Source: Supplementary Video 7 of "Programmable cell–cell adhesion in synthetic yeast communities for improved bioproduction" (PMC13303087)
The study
The authors build budding yeast (Saccharomyces cerevisiae) strains with chosen adhesion proteins, some also made to depend on each other for nutrients, and test how adhesion and cross-feeding affect cell arrangement, growth and production of a compound.

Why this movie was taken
It shows the base strain 007Δ, a BY4741 derivative with seven flocculation and agglutination genes deleted (FLO1, FLO5, FLO10, FLO11, AGA1, AGA2, SAG1), with no adhesion gene added back and without the cross-feeding auxotrophies. It is a companion to a movie of the same pair expressing FLO1. Cell 1 carries sfGFP (green) and cell 2 carries mRuby2 (red); the colours only mark which strain a cell belongs to. Single panel, confocal, 20× objective, in minimal medium at 30 °C under a coverslip. The caption gives 24 hours in total; the methods give one image every 30 min for the time-lapses. No clock or scale bar is visible in the frames checked.

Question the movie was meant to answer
How do the two strains grow, and how are green and red cells arranged relative to each other over time?

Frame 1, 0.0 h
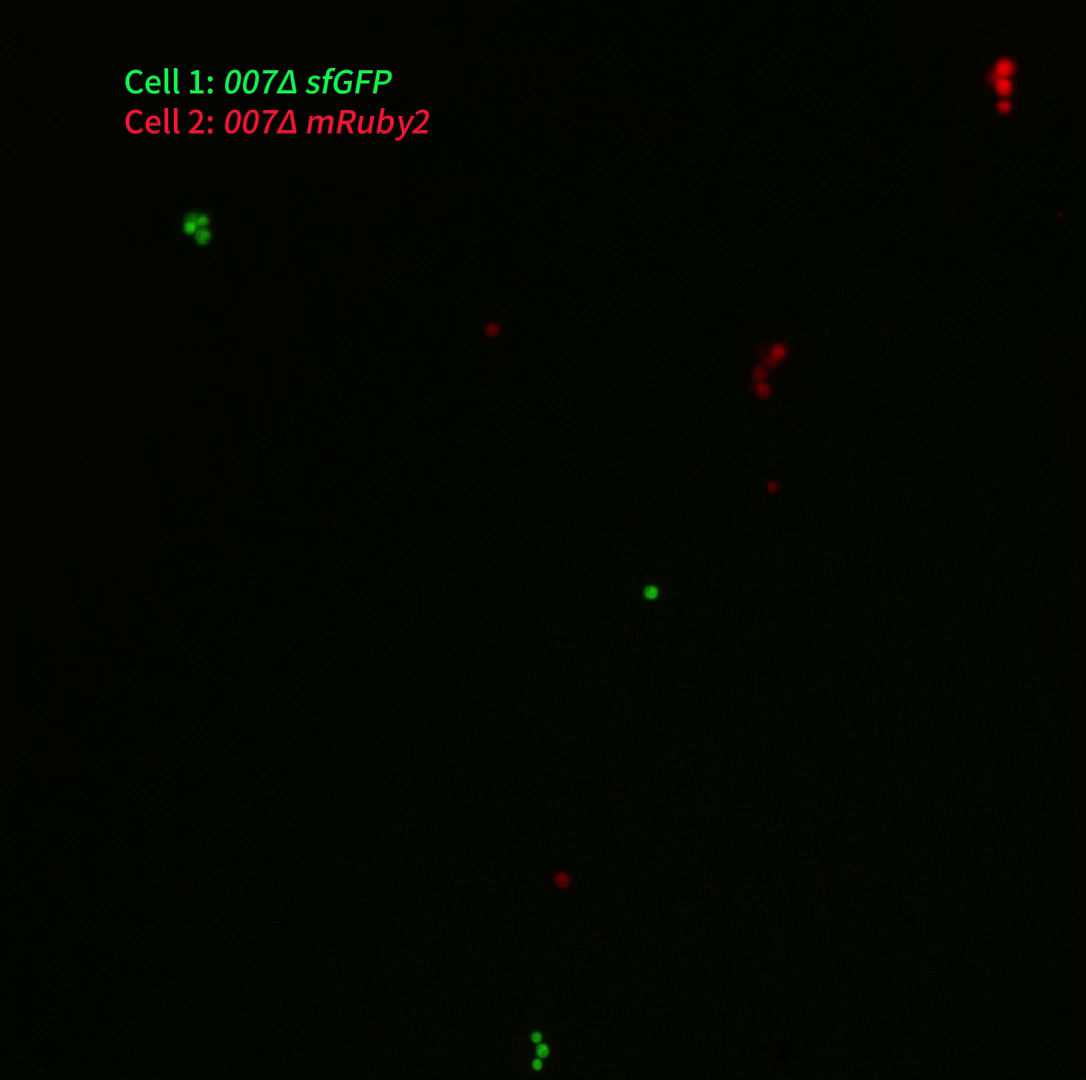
Two budding yeast strains share this field, identical by design except for a cytosolic marker, sfGFP or mRuby2, that reports lineage. A yeast cell multiplies by growing a bud, building a septum at the neck and then digesting it so the daughter comes free. Whether relatives or strangers then stay together normally depends partly on wall proteins: flocculins, which in Flo1's case bind mannans on neighbouring cells, and the mating agglutinins. 007Δ lacks seven of these genes, and neither strain needs the other for nutrients. The movie therefore asks what arrangement arises from division, confinement under the coverslip and chance encounters alone, as the baseline for the FLO1 pair.

The population is now very sparse, with ample room to grow. The sfGFP strain has one lone cell and two groups of about three or four; the mRuby2 strain has three lone cells and two small groups. Every group contains a single strain, so these are probably mothers with attached buds or recently divided daughters rather than adhesive clumps, although one frame cannot show ancestry. mRuby2 brightness differs between cells, which may reflect expression or focal height. No sfGFP cell touches an mRuby2 cell, so contact between the strains has yet to be tested.

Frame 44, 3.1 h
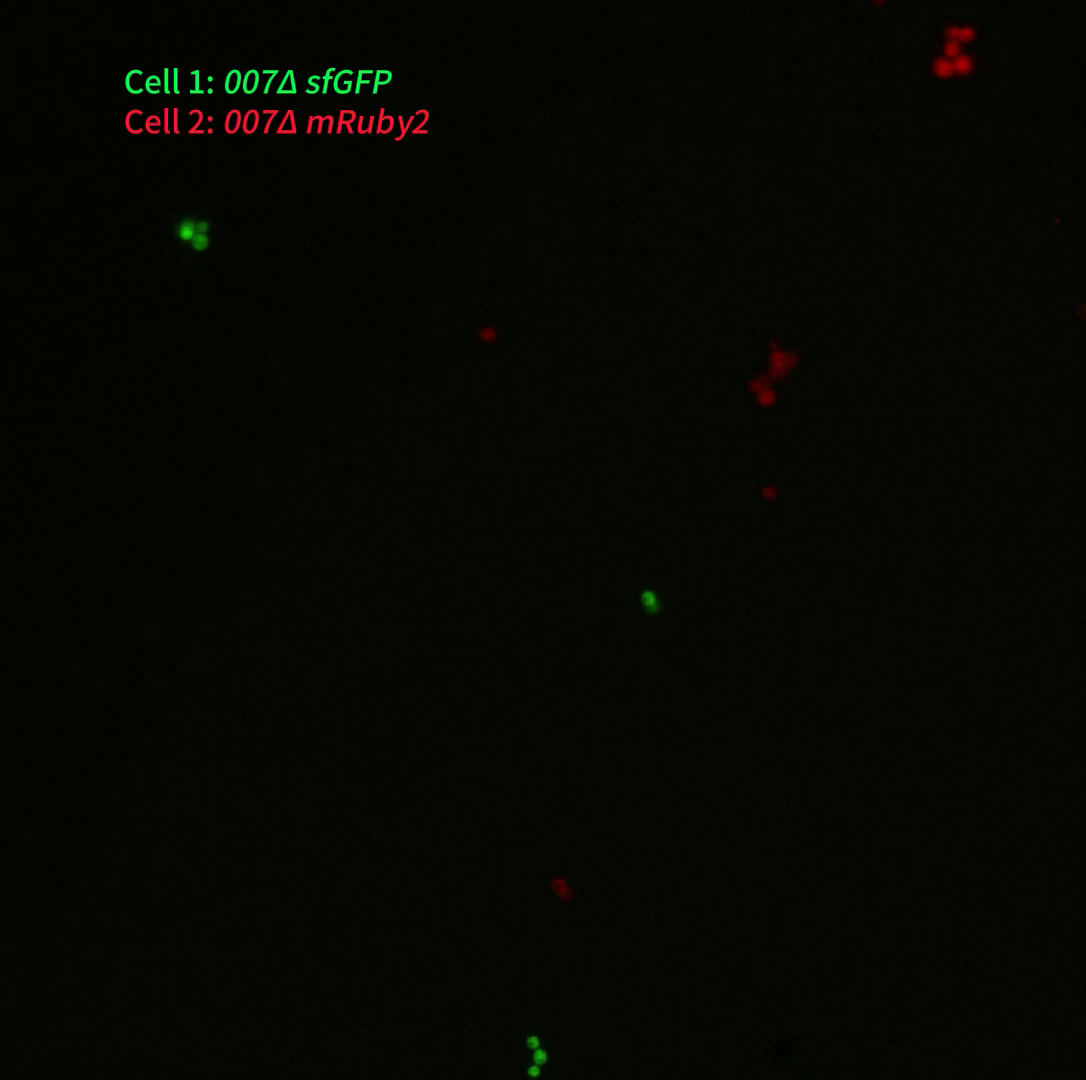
Both strains are starting to bud. The opening image is held to about 1.6 h, so the stillness before then cannot time a lag. When a new image comes at 1.7 h the single cells still show no clear bud, so they were probably adapting to the medium and coverslip, or growing in G1 toward the size needed to pass Start. From 2.3 h growth becomes visible: the lone sfGFP cell carries a second, dimmer body, clearer by 3.1 h, one lone mRuby2 cell has become two-lobed, and the central mRuby2 group has put out new lobes. Each new body sits against its likely mother, as expected of a bud. Entry is uneven: the sfGFP trio still shows three cells, and at least one lone mRuby2 cell remains single.

The brightest mRuby2 group, now about five cells, has moved several cell widths by 1.7 h and keeps shifting and rearranging much more than its neighbours, yet stays together. It is therefore loosely held to the substrate, while its cells probably remain linked by undigested septa, though residual wall stickiness could contribute. sfGFP and mRuby2 cells still have not met.

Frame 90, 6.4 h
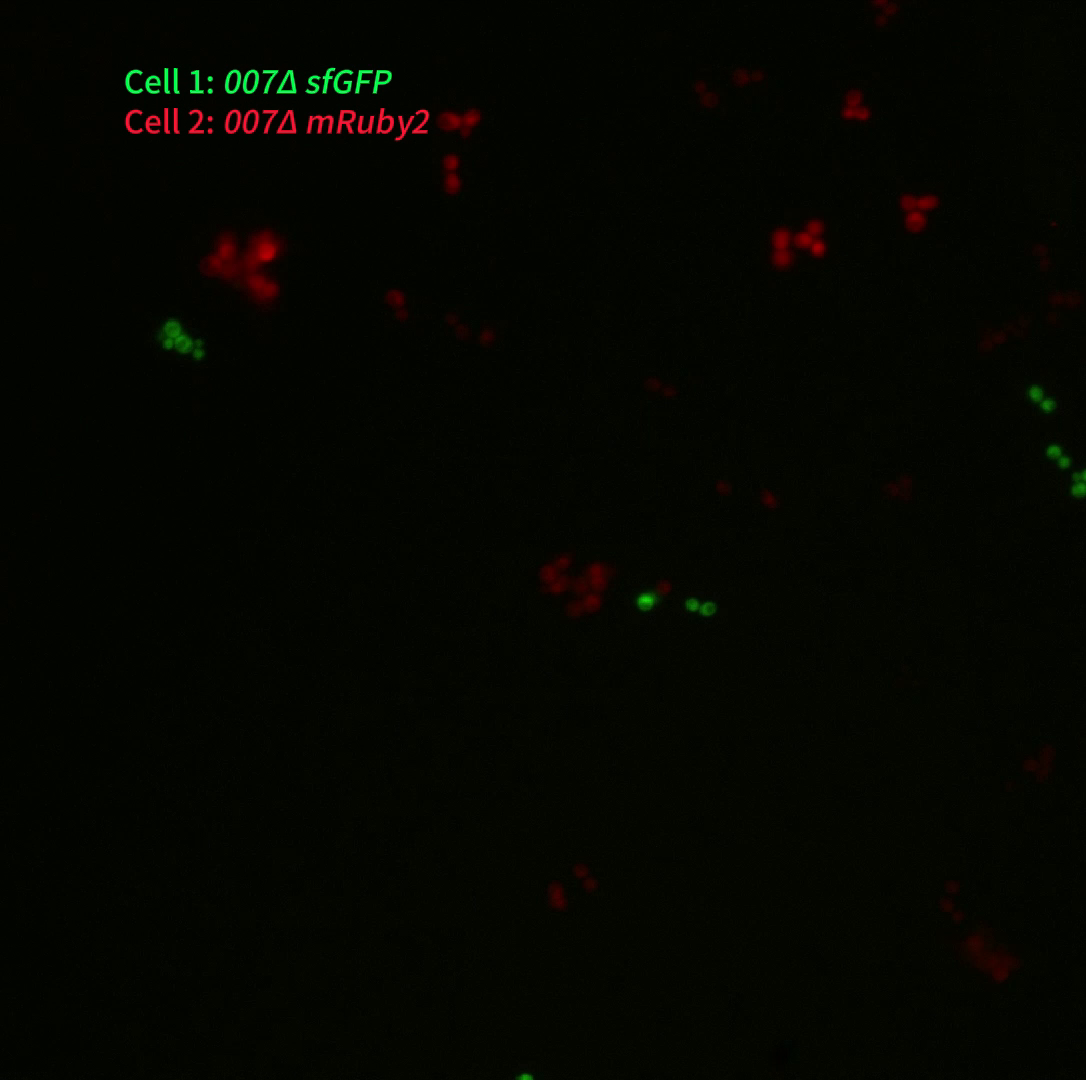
Both strains are now budding and letting daughters go. A lone mRuby2 cell is two-lobed by 4.8 h, a separated pair by 5.3 h, then three bodies, and the isolated sfGFP cell becomes one cell plus a detached budding pair. Septum digestion (in yeast generally by chitinase and glucanases) probably frees them. The five-cell mRuby2 group, slow to change until 4.8 h, breaks into several packets of about three to six cells, which fits temporary septal links better than stickiness.

Groups also travel. A large mRuby2 cluster enters after 3.7 h and leaves small packets behind, and several groups drift roughly the same way while many single cells stay put. Yeast cannot swim, so slow flow probably carries poorly anchored cells. Because groups arrive and leave, total cell number is not a growth measure here.

The central mRuby2 group drifts up to the isolated sfGFP cell at 5.9 h, apparently touching it, and has moved off by 6.4 h. One mRuby2 cell remains alongside, but encounter has not bound the strains into a mixed clump.

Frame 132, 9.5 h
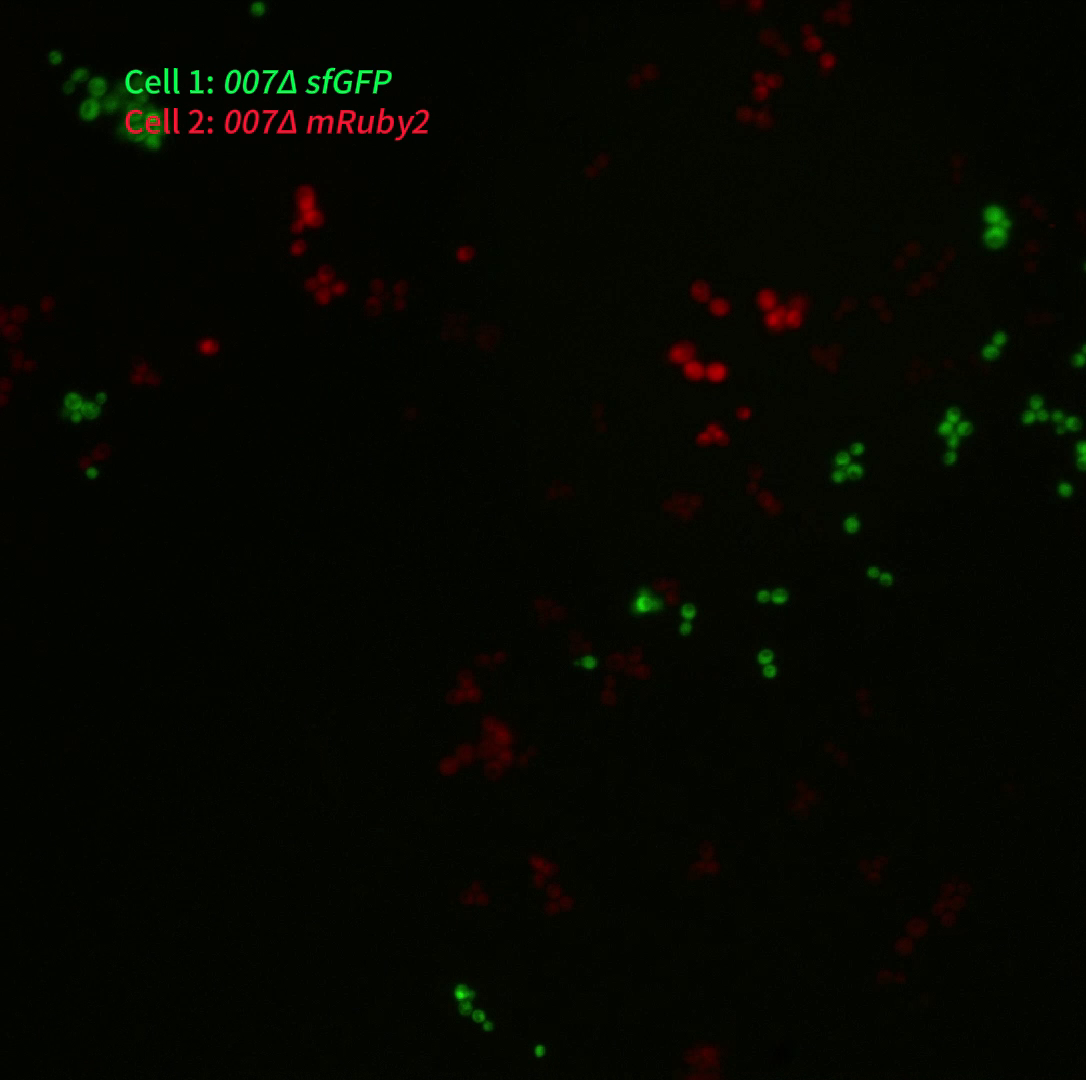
Separation now broadly matches budding, so most families spread as small same-strain packets. Two sfGFP packets can be followed with fair confidence from about three cells at 7.4 h to four at 8.0 h and five or so by 9.5 h, with single or paired cells lying close by, probably shed daughters. The immobile sfGFP founder near the centre is also dividing: blurred buds swell around it. The brightest mRuby2 group lengthens to roughly seven or eight cells by 8.2 h, then sheds a pair by 8.6 h, consistent with septal links being cut a generation or so after they form. One large sfGFP cluster of a dozen or more cells enters at the top left by 7.7 h, so bigger groups exist, but it opens into separate cells and a smaller mass by 9.3 h.

The best test of adhesion comes where the large mRuby2 cluster drifts against an sfGFP group at 6.9 h, passes it by 8.0 h and then moves off in pieces, leaving the sfGFP group intact. Contact lasting perhaps an hour created no durable bond. The mRuby2 cell beside the central sfGFP founder has become about three, but staying put explains that neighbourhood without adhesion. New sfGFP cells also drift in, so immigration still inflates the count.

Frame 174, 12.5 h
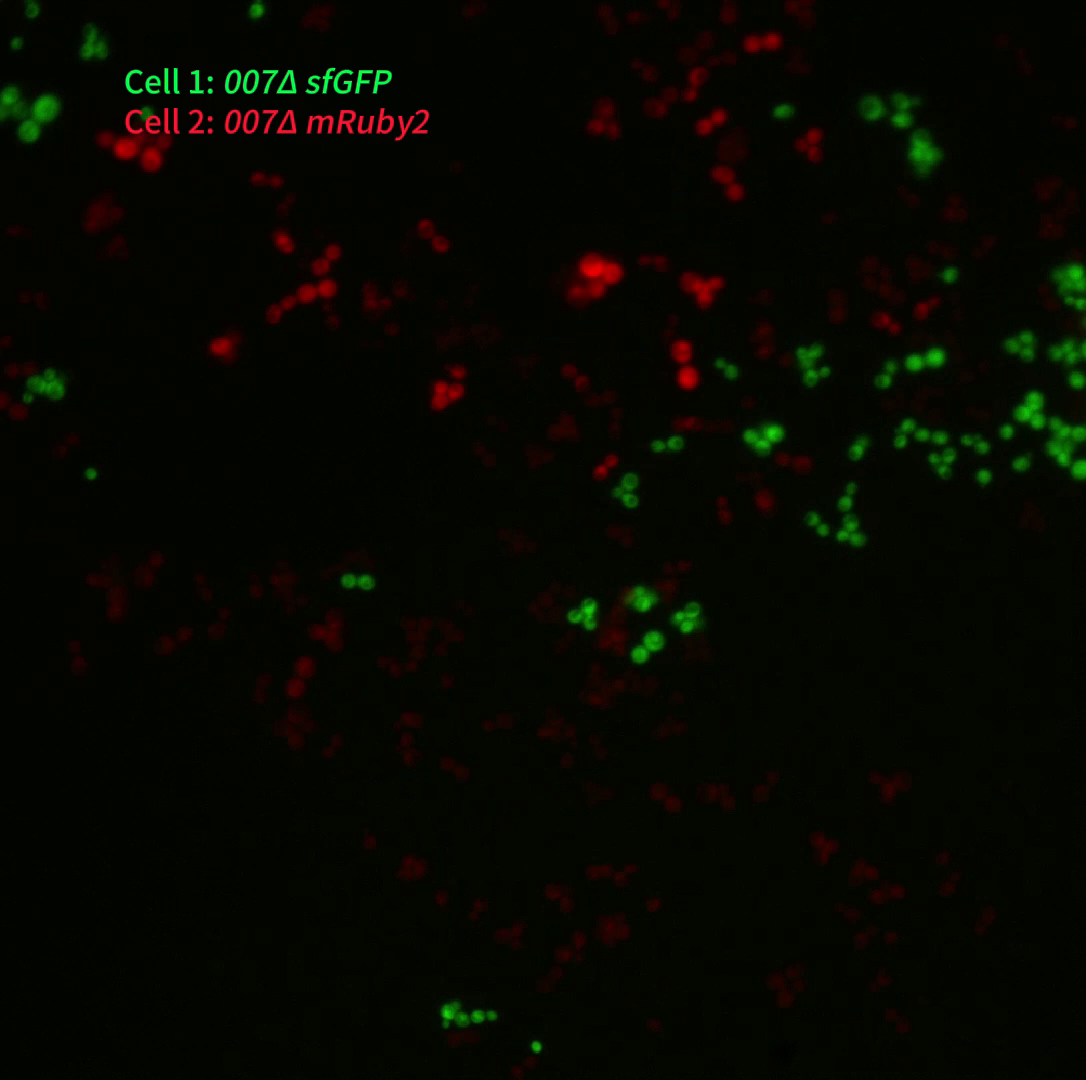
Both strains are now multiplying faster than packets leave, so the field fills while the units stay small, mostly two to six cells. Budding and cell separation appear to be keeping pace. The brightest mRuby2 group, compact at 9.5 h, appears as pairs and a single cell by 10.0 h. A row of about four sfGFP cells at 11.0 h has probably broken into smaller units by 12.0 h, as expected if its links were septal. The near-identical 11.0 and 11.5 h views look like a repeated image, not a pause in growth.

Crowding now brings the strains together without binding them. sfGFP packets surround dim mRuby2 cells near the centre, some apparently overlapping, perhaps at different depths. By contrast, an anchored sfGFP cell flanked by mRuby2 cells at 9.5 h has lost those neighbours by 12.5 h. It is still single, so either it is not dividing or its daughters drift off. The sfGFP-rich side probably reflects local descent plus immigration, not active sorting.

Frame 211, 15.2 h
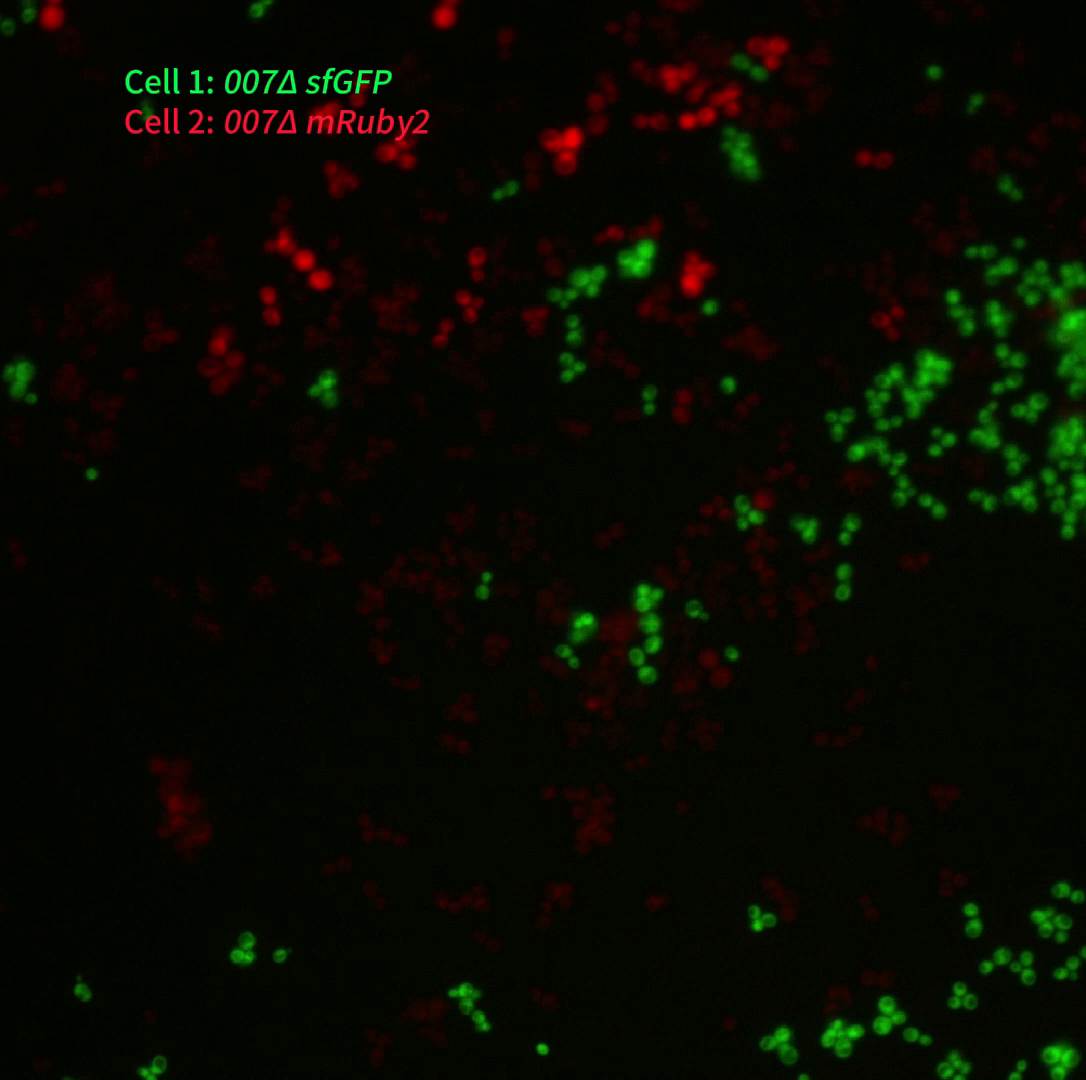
Growth and drift are now crowding the strains, and close contact still does not hold them together. The clearest trial comes near the upper centre: a bright sfGFP packet drifts toward a compact mRuby2 group, overlaps or touches its edge at 14.7 h, and lies clear of it by 15.2 h, both groups intact. Such brief contact is expected without the deleted adhesins, although the two may sit at slightly different depths.

The sfGFP-rich side thickens into a dense field, yet pairs and small packets with gaps remain resolvable, suggesting packing of separate families. Division probably contributes, but the many sfGFP packets appearing at the lower margin from 14.7 h arrive too quickly for local budding and must be mostly immigrants. A larger, dim mRuby2 cluster also drifts across intact, so not every group stays at two to six cells; incomplete separation or weak residual stickiness could explain it. Two small, anchored sfGFP cells remain single, probably arrested or dead, or shedding daughters between images.

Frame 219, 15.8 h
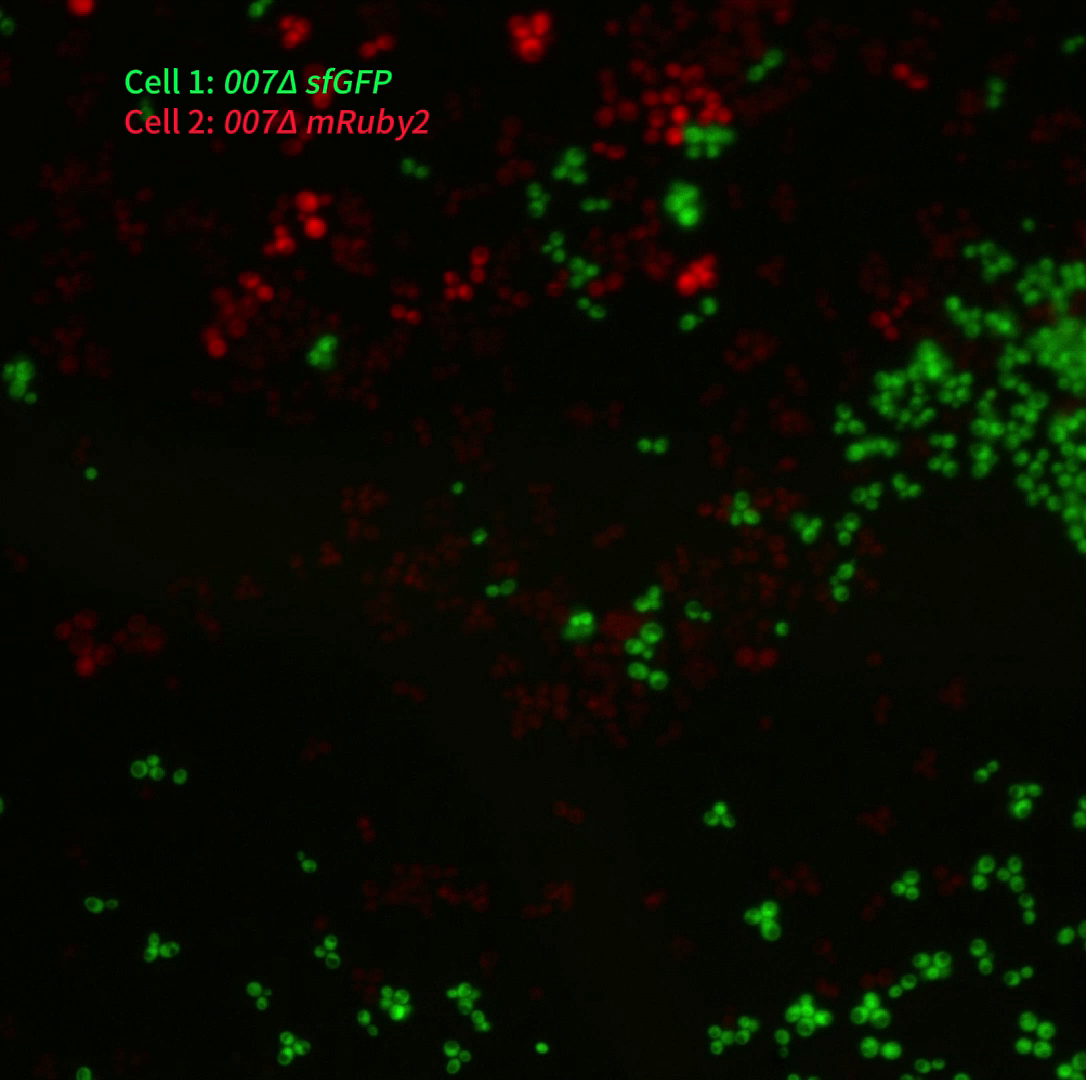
Flow is moving both strains alike while septal separation keeps the units small. In the lower left, an sfGFP trio with a companion cell and the large dim mRuby2 cluster have probably travelled a similar distance in the same direction. That points to a shared current rather than strain-specific behaviour. The mRuby2 cluster also appears to have loosened into two parts, which favours incomplete separation over the residual stickiness I suggested earlier. Near the centre, a column of sfGFP cells is now spaced into three small units, probably as septa between siblings were cut.

More sfGFP packets occupy the lower field, too many for half an hour of budding, so immigration continues. The sfGFP-rich side is tighter but still shows gaps. Near the upper edge, an sfGFP packet now abuts an mRuby2 group, a new contact whose durability is untested: the scene is unchanged after 15.4 h, probably one image held rather than stable contact.

